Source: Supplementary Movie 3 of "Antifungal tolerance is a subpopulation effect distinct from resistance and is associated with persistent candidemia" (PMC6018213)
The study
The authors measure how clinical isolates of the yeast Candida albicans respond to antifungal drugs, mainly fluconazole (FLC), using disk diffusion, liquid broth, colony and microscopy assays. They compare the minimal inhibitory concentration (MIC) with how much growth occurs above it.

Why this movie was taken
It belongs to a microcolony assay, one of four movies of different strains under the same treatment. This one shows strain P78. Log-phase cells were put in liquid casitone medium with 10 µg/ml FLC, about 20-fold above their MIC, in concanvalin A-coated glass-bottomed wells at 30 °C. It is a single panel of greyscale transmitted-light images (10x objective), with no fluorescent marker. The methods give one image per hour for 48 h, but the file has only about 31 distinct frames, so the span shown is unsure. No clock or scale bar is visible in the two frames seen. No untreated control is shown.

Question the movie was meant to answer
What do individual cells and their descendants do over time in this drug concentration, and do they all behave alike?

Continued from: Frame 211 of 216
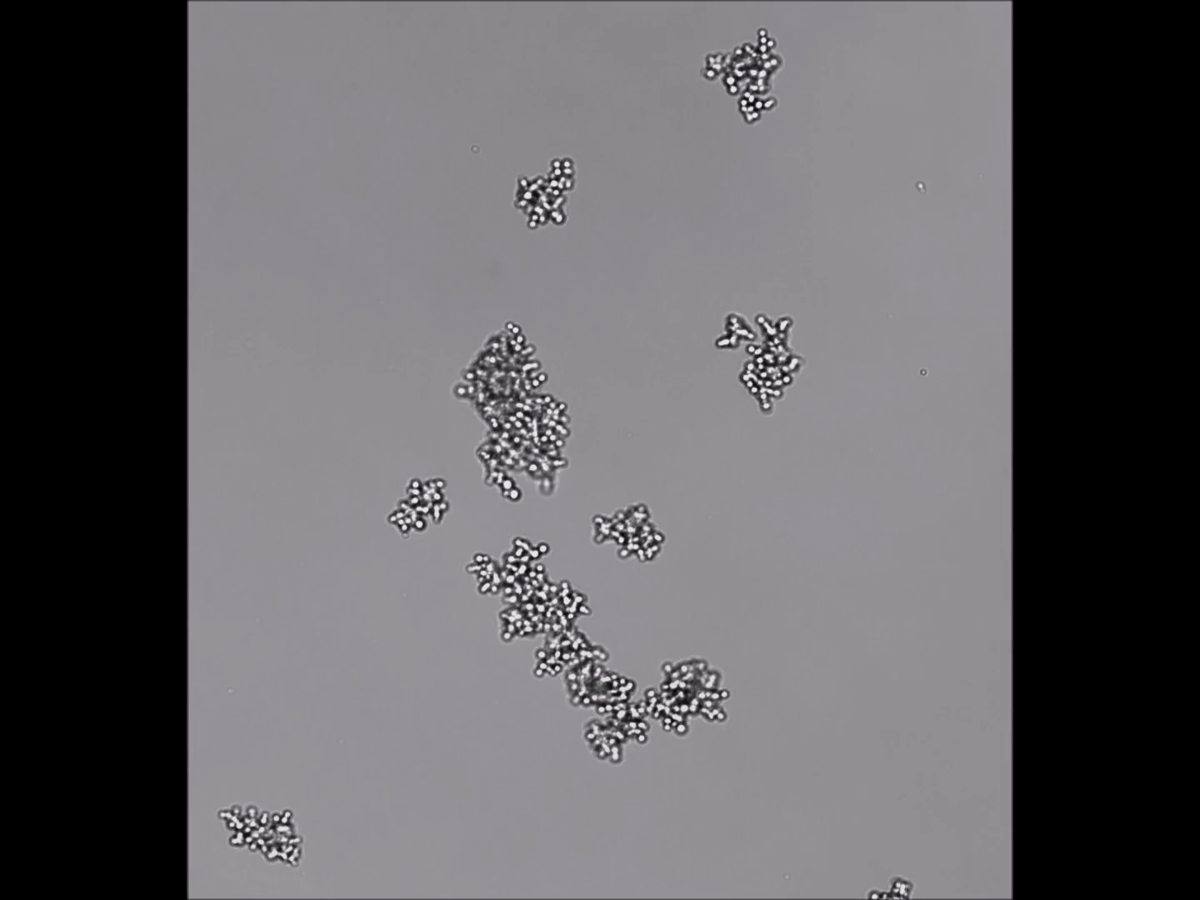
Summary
*Candida albicans* grows by budding, and each bud needs new sterol-containing membrane. Fluconazole blocks Erg11, so cells dilute their ergosterol as they divide. Eleven founder families began with about two to seven bodies (frame 1). Visible bodies rose by about half in the first step and by about 40% in the second (frames 10 and 19). Growth then slowed from frame 28, and the ground covered was rising by only 7 to 8% per step by frame 64. This fits ergosterol dilution, though there is no untreated control.

The slowing stopped there. Ground cover kept rising by about 6 to 15% per step to the end (frames 64 to 211). Neighbouring families merged, attached clumps folded, broke and rejoined, and the largest cluster became dense, probably by stacking. By frame 211 most families held roughly twenty-five to fifty visible bodies, and the largest merged cluster about a hundred or more. Total ground covered rose about 14-fold, close to four doublings. The file holds 24 distinct images, so this took 23 h if they are hourly, or about 46 h if they span the stated 48 h. Early doubling took about two images and late doubling about nine. I saw no clear lysis or filament.

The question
The movie answers partly. Descendants of every visible founder family kept dividing slowly above the MIC (frames 1, 91 and 211), so growth was not confined to one or two rare families. Families gained cells at different moments, and the starting pair I followed budded late (frame 19), but relative to starting size most expanded roughly 11- to 18-fold. Individual cells did differ: in the family from that pair, an enlarged round cell and a long body showed no clear growth while smaller cells budded beside them (frames 181 to 211). Crowding hides how common this is. The companion movie of the low-growth strain P87, at the same drug concentration, also shows rapid early budding, but its largest family spread only about a quarter more after frame 91, whereas P78 nearly tripled. The early burst is therefore shared and the sustained slow growth separates these two strains, with one field each. Mechanism is not measured.

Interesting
1. Daughters stay attached in branched chains (frames 19, 145). Fluconazole may hinder cell separation; in other work mothers and daughters failed to separate under this drug and formed three-lobed cells that can produce abnormal ploidy (PMC3958355). Normal delayed separation or concanavalin A adhesion could explain it. Confidence is low. Septum and nuclear labels, with an untreated control, would test it.

2. Fold gain looks similar across families despite different starting sizes (frames 1 and 211), while cells within a family differ. This could mean most founders produce both slow-growing and stalled descendants, instead of a few resistant mutants. Confidence is moderate for the pattern, low for the cause. Lineage tracking at higher magnification, then retesting the MIC of recovered cells, would separate these.

3. Early growth gives way to slower budding that then holds steady (frames 10 to 211). Cells lost ergosterol enrichment at growth sites within two to three hours of high fluconazole yet budded at a normal rate in other work (PMC10746211), so the early burst need not mean tolerance. Later growth may rely on residual Erg11 activity, drug efflux or abnormal sterols, which other work links to tolerance (PMC9973333). Confidence is low to moderate. Timed sterol profiling, and blocking efflux or stress responses, would test it.

